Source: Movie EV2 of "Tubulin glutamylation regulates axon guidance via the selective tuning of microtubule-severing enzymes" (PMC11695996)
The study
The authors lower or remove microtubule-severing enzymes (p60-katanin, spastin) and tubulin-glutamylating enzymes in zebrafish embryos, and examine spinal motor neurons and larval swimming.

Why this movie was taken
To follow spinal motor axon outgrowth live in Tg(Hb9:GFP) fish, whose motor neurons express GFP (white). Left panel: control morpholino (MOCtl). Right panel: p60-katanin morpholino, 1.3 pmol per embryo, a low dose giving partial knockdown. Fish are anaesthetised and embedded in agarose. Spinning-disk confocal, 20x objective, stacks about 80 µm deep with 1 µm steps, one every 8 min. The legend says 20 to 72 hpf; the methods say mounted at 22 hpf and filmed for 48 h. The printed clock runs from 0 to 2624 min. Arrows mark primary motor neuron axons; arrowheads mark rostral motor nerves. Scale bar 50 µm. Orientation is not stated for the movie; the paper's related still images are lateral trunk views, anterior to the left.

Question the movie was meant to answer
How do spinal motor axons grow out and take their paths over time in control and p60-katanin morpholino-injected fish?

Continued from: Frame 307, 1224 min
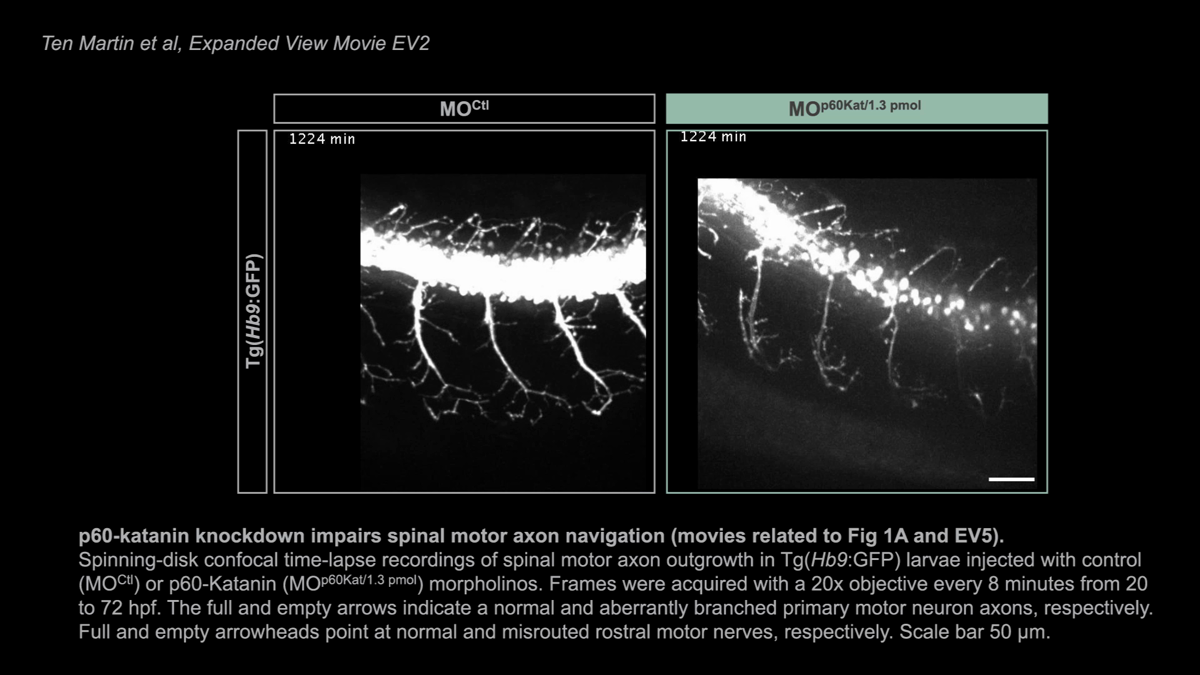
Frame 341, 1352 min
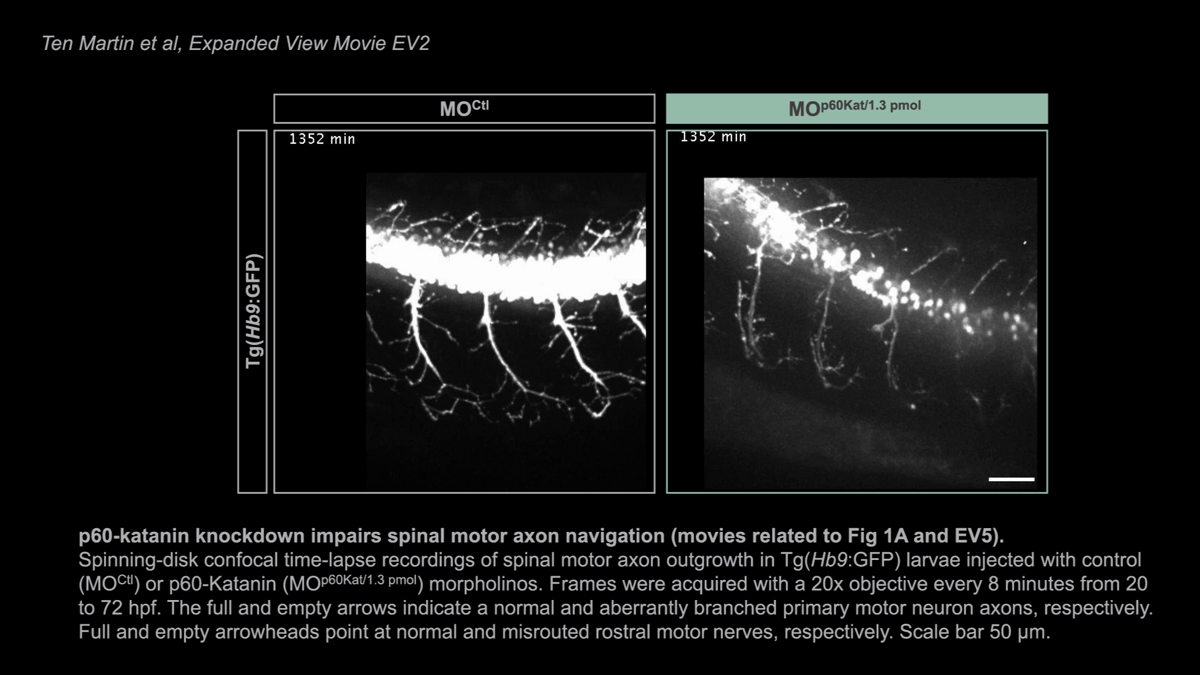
A morphant motor nerve is building up its new proximal branch while most established arbors hold. Just below the cord exit of the third axon still in view, the branch that began before 1176 min goes from roughly 20 to 30 µm between 1224 and about 1296 min, thickens, and opens into a fan by 1352 min, pointing rostrally and ventrally if anterior is left. Its thickening suggests a microtubule-supported branch, or several axons joining one path. It could be the start of a rostral motor nerve, which in other work is formed by secondary axons (PMC6141775), but it is too short to judge its route. The control's matching stubs are still shorter, so late outgrowth here is not obviously delayed by partial katanin loss.

The recurrent process beside the first axon persists, supporting a lasting branch. The second axon's lower shaft looks more clearly doubled, perhaps by a similar branch or a following axon.

Control shafts and terminal meshes barely change. Morphant cord cells and the most caudal ending dim, probably through bleaching or depth, so I would not infer cell or axon loss.

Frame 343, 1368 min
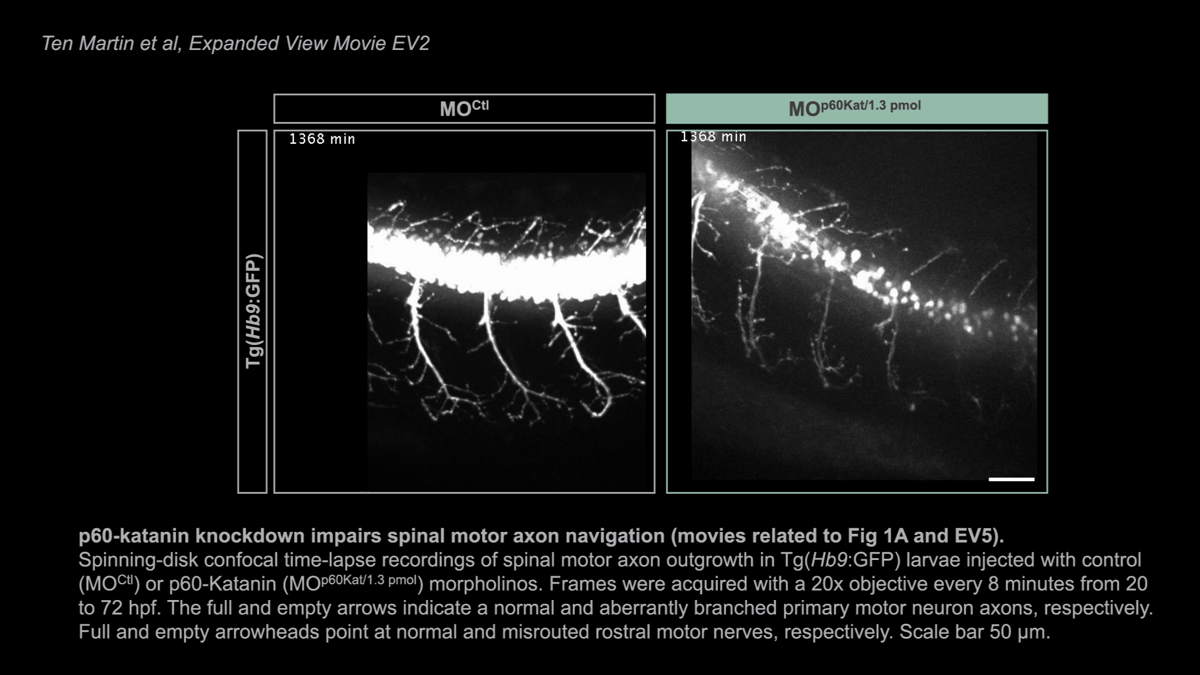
Motor axons in both fish hold their layout over these 16 minutes, and only fine endings remodel. In the morphant, the side branch on the third axon (counted as before) gains no clear length, but its blunt, forked end now looks splayed into several finer twigs. That is probably actin-driven probing ahead of a microtubule-supported stalk, so its later route is still open.

The morphant view now takes in one more segment, and its shaft lies about 70 µm from the next nerve, the same spacing as the originally marked axon had. With the curled side branches in matching positions, this is almost certainly that axon. Its curled processes leave a thick shaft just below the cord and curve caudally, if anterior is left, so a katanin-depleted nerve can keep several proximal branches. Controls also branch there, so this alone is not misrouting. The distal shaft runs along the field edge, so the loop cannot be judged.

The recurrent beaded branch beside the next axon stops roughly 35 µm from these branches with no visible link.

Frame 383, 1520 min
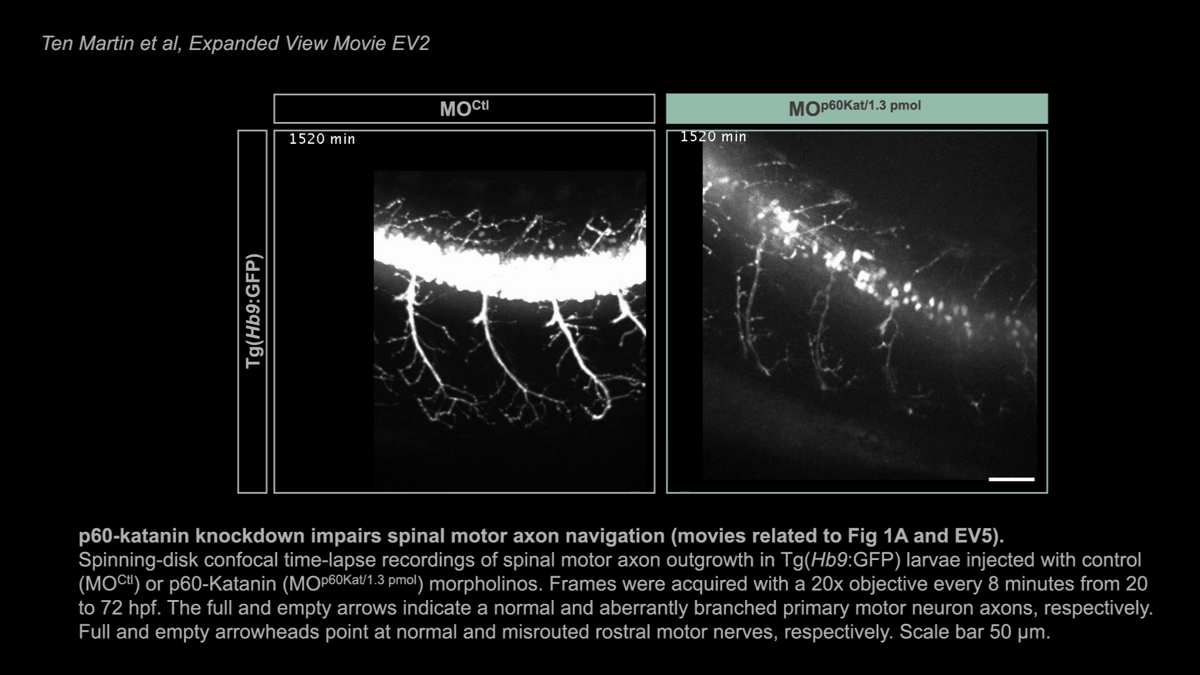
Both fish are now producing thick proximal side branches just below the cord exits, while older arbors mostly hold. In the control, short, blunt branches become clearer on the second and third visible axons, pointing rostrally if anterior is left. In the morphant, the second axon (counted as before) joins the third by forming a branch roughly 35 µm long that leaves rostrally and then bends ventrally. This repeated position strengthens the rostral motor nerve reading, so the origin of these branches is not abnormal, and their presence argues against a large delay in the morphant, although the segments may not be matched.

The third axon's branch gains little length, but from about 1440 min its end broadens into a fan and tilts somewhat more ventrally. Its axons' growth cones are probably spreading and probing there, with microtubules not yet committed to one route. Altered severing could prolong that choice, but pausing is also normal, so misrouting is not established.

On the first axon, a short beaded twig grows out from the upper shaft until it nearly touches the top of the recurrent branch. Morphant cord cells dim further, probably through depth or bleaching.

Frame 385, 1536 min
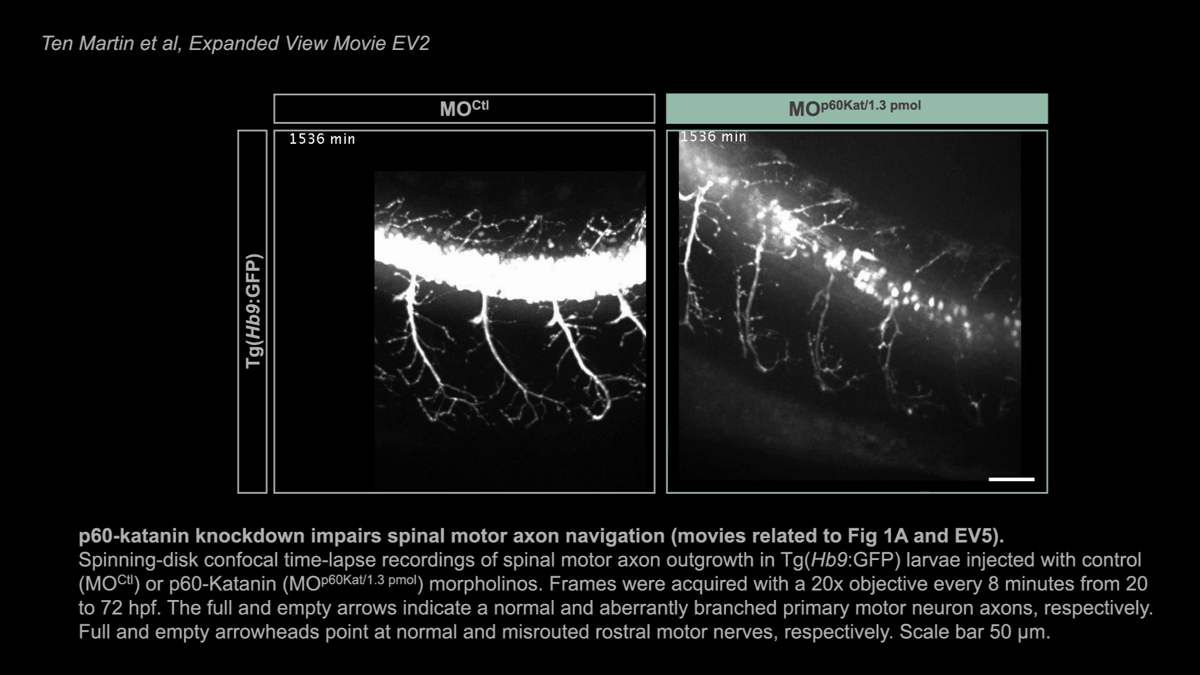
Motor axons in both fish keep their layout over these 16 minutes. Control shafts and meshes hold, and the morphant's fan-ended proximal branch on the third axon (counted as before) neither lengthens nor commits to a new direction. Its finer outline probably reflects sharper sampling of that depth.

The morphant view again takes in the originally marked axon, one segment further rostral if anterior is left. Its caudally curving side branches have persisted since at least 1368 min, probably with microtubule support despite reduced katanin. Its shaft is now thick and ends bluntly, with a dense cluster of fine twigs on the caudal side, so the earlier forked start did not stop it from building an arbor. The rostral limb of its loop would lie beyond the field edge, so whether the loop survived stays unknown. A thick process also leaves rostrally near the cord exit. It could be a rostral motor nerve, but the field edge cuts it off.

The first axon's recurrent branch has its upper end close to a short twig from the shaft. Because the branch grew back from the distal bend hours before the twig appeared, the two have probably met rather than formed one descending nerve.

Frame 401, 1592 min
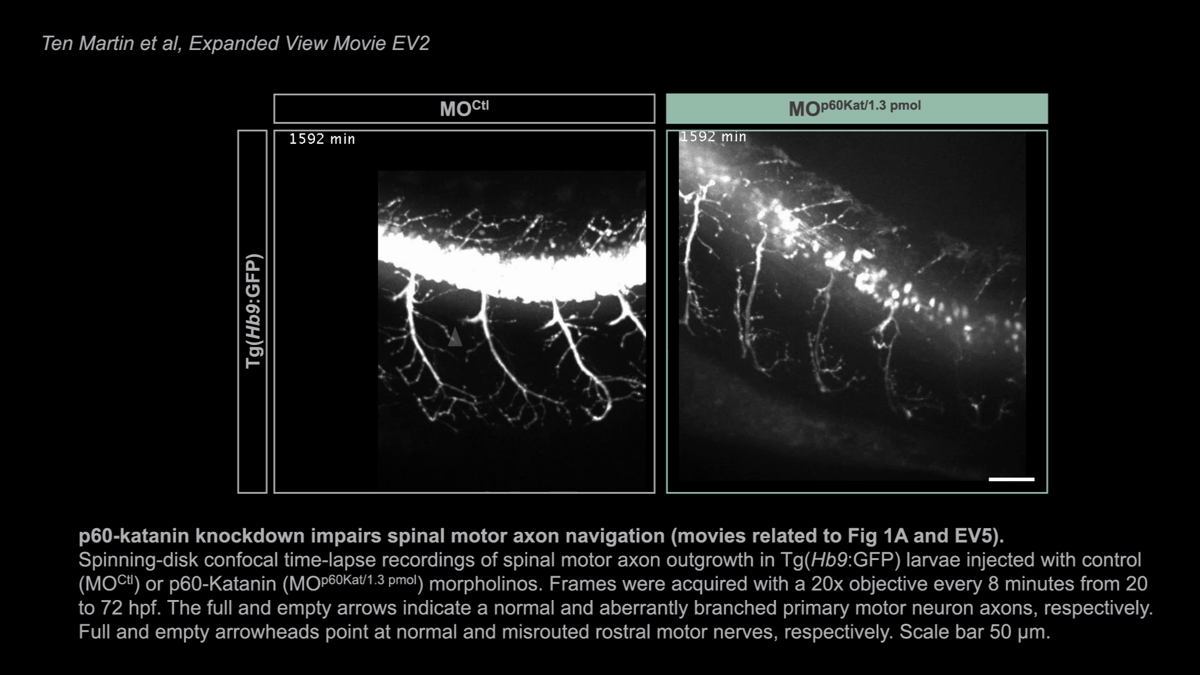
Secondary motor axons in the control are probably beginning to pioneer a rostral motor nerve. On the second visible axon, the short proximal branch described at 1520 min changes from a blunt stub into a longer, tapered process with a fine, faint tip, gaining roughly 7 to 10 µm in under an hour. That is close to the earlier pace of primary axons, and suggests its growth cone has moved from probing to advance, with microtubules probably filling the stalk behind an actin-rich tip. The authors' full arrowhead appears just below this tip, marking a normal rostral nerve, which strongly supports my rostral reading and anterior to the left. The third axon's branch shows no clear advance, and the fourth's gains perhaps a few micrometres.

The older control meshes and dorsal arches hold. In the morphant, shafts, distal clusters and the fan-ended branch also stay in place without clear extension, so that branch's route remains undecided. One slow hour is too little to call it stalled or misrouted.

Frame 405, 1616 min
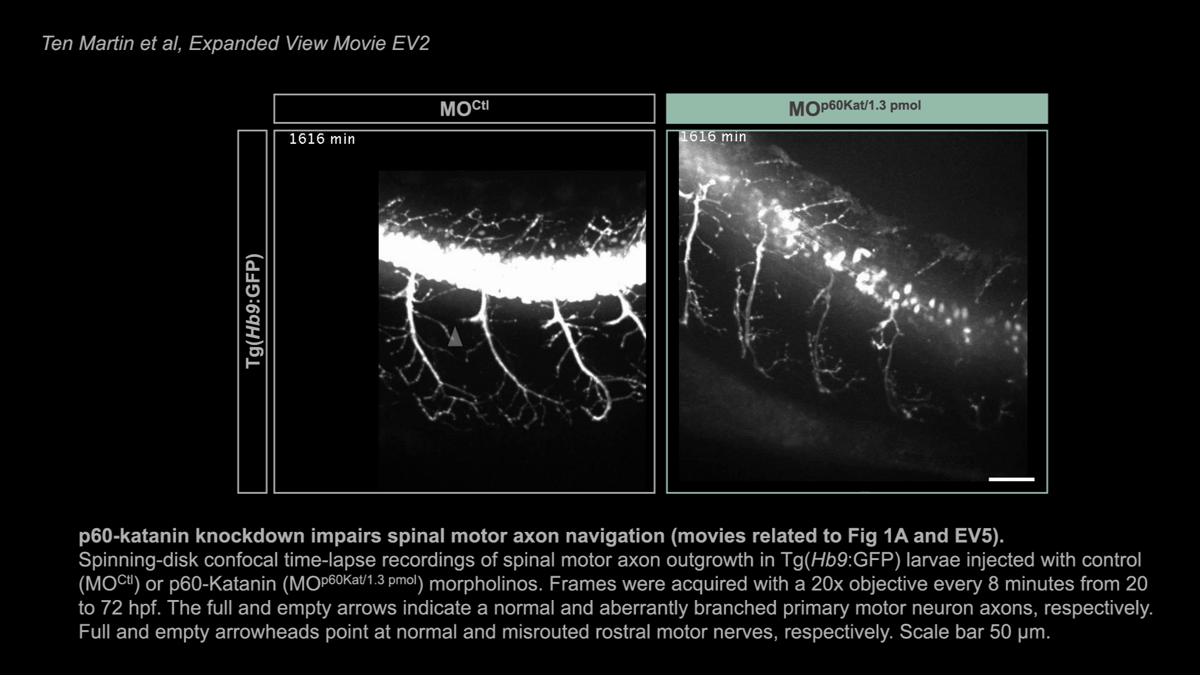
Motor axons in both fish hold their layout over these 24 minutes. Even at the earlier primary-axon pace, a growth cone would add only about 4 to 5 µm. In the control, the rostral branch above the arrowhead keeps its tapered form without clear further gain, so its advance is slow or intermittent, but it has not withdrawn.

In the morphant, the fan-ended branch stays short and tilted ventrally. Only its finest tips seem to change outline, which fits actin-driven probing on a stable, probably microtubule-supported stalk, with no route chosen yet. The second axon's branch is similar, still bent ventrally alongside its shaft, so this undecided posture is not unique to one nerve.

On the first axon, the recurrent branch persists with its upper end still beside a short twig from the shaft, as if the two had met. Shafts, distal clusters and dorsal arches are maintained, so reduced katanin is not destabilising established branches here.

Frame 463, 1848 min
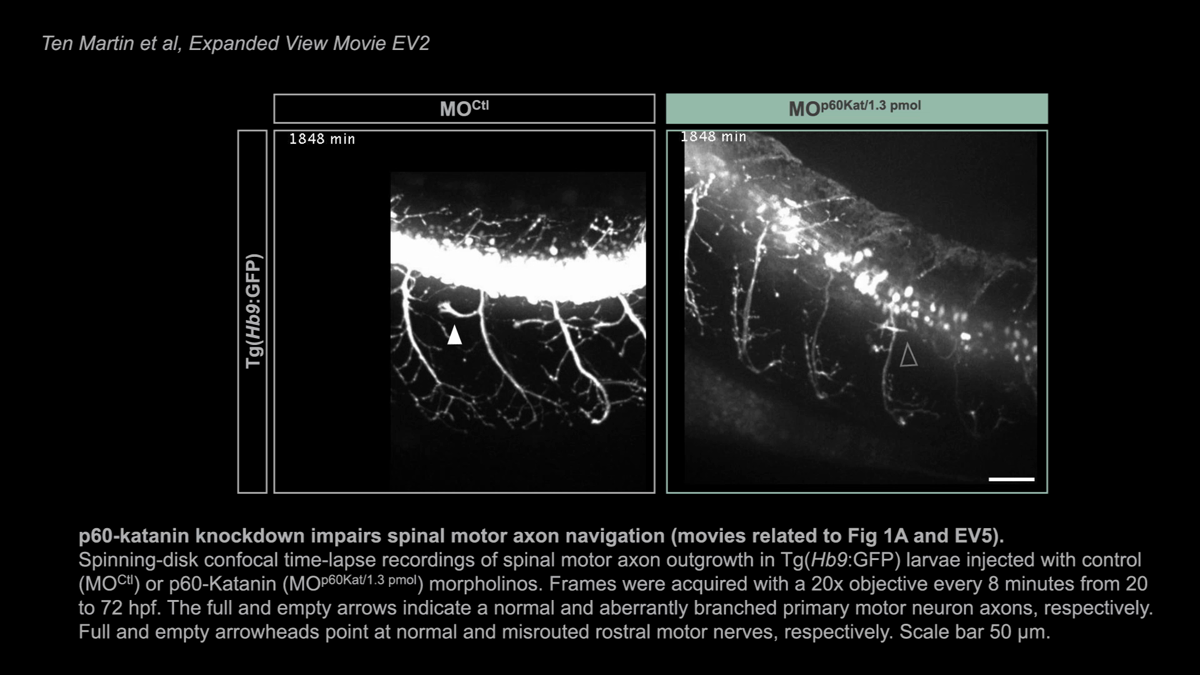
Secondary motor axons in the control now extend rostral nerves in bursts followed by a pause. The branch on the second visible axon goes from roughly 25 to 45 µm long between 1616 and about 1690 min, faster than the earlier primary axons. It then holds its length while its stalk thickens and its tip broadens, turning slightly dorsal, probably probing at a choice point while follower axons fasciculate. On the third axon, the ventrally tilted stub thins as a straight rostral process takes over, roughly 50 µm long by about 1776 min.

The morphant's second axon makes a similar switch: its ventrally bent branch gives way to a rostral arc roughly 45 µm long by 1848 min. The most caudal clear shaft, which had faded, is visible again with a rostral arc of its own, so it had been out of depth.

The third morphant axon takes the other side. Its fan swings against the main shaft, crosses it from about 1800 min and projects roughly 13 µm caudally by 1848 min, where the authors' empty arrowhead classes the nerve as misrouted. Reduced katanin may therefore disturb route choice in some nerves while others still turn rostrally.

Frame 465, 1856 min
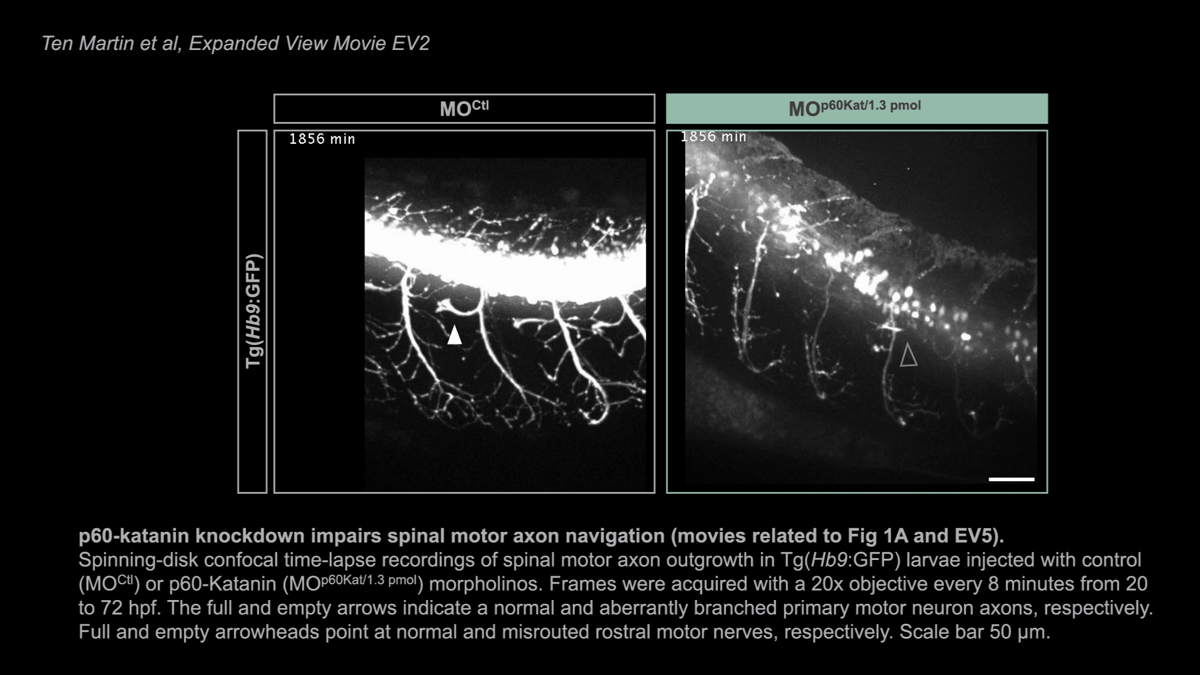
The motor axons did not visibly extend in these eight minutes, but the control view now takes in roughly 28 µm more tissue rostral to its first axon, including a fairly thick process running rostrally from near that axon's proximal shaft. It was exposed rather than newly grown, since its base was already at the old field edge, and its far end is still cut off. Together with the rostral processes on the second and third axons, and a shorter one on the fourth, it suggests that control secondary axons make this turn segment after segment, as a cue repeated in each segment would produce.

The second axon's rostral branch keeps its length and splayed tip, so the pause continues. The third's looks thicker and blunter, but the whole control signal is slightly brighter, so I would not infer added axons.

The morphant's marked nerve keeps its short processes on both sides, still without a longer rostral branch.

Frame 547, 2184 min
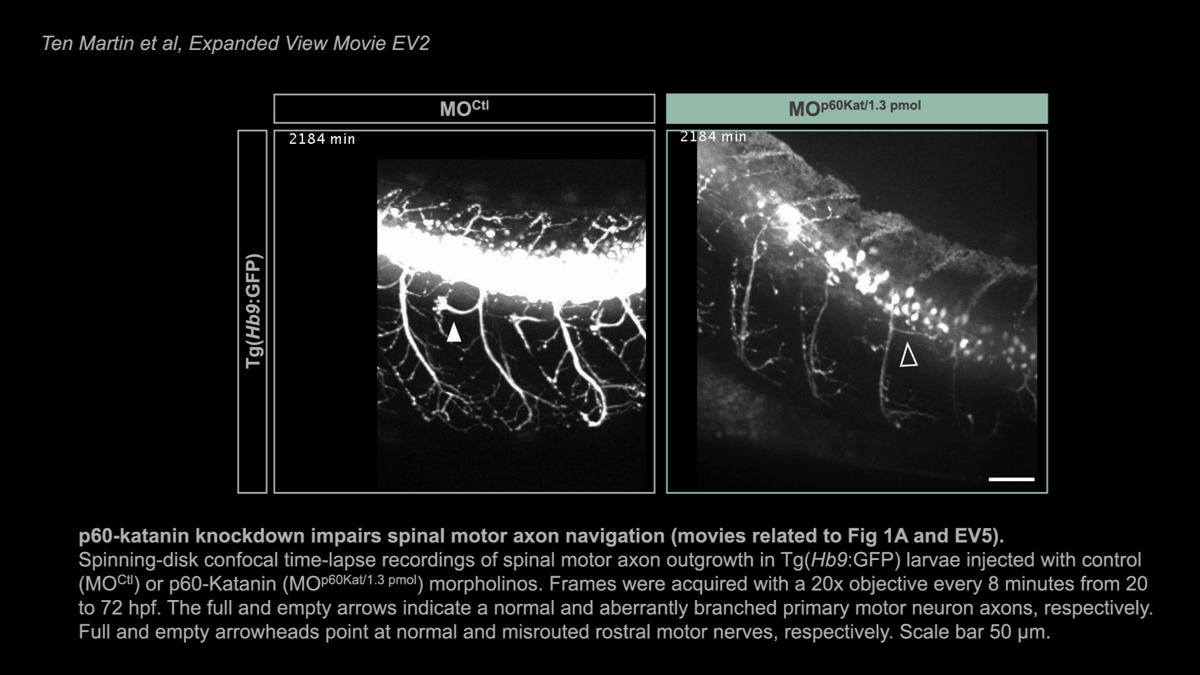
In the katanin morphant, late axons of the marked nerve now commit to a caudal route. On the third axon, the caudal process goes from roughly 13 to 45 µm between 1856 and about 2024 min, close to the earlier primary-axon pace, then slows, and its tip curls dorsally toward the cord by 2184 min. Over the same hours the rostral side of the fan shrinks from nearly 20 µm to almost nothing. Growth is thus moved across the shaft rather than stalled, which favours faulty turning over delay. Spastin-depleted zebrafish show a similar caudal turn of the rostral nerve (PMC6141775). However, normal dorsal motor nerves also leave caudally just below the cord, so a dorsal nerve beside a failed rostral one is an alternative, and the movie shows only axon shape.

A bright, cell-sized body settles at the exit of the second morphant nerve by about 2100 min, possibly a motor neuron soma leaving the cord.

In the control, the third axon's rostral branch turns ventrally, its new limb growing from roughly 10 to 45 µm. The second's keeps its length, its tip becoming a knobbier cluster that is probably still probing. Older shafts persist in both fish.

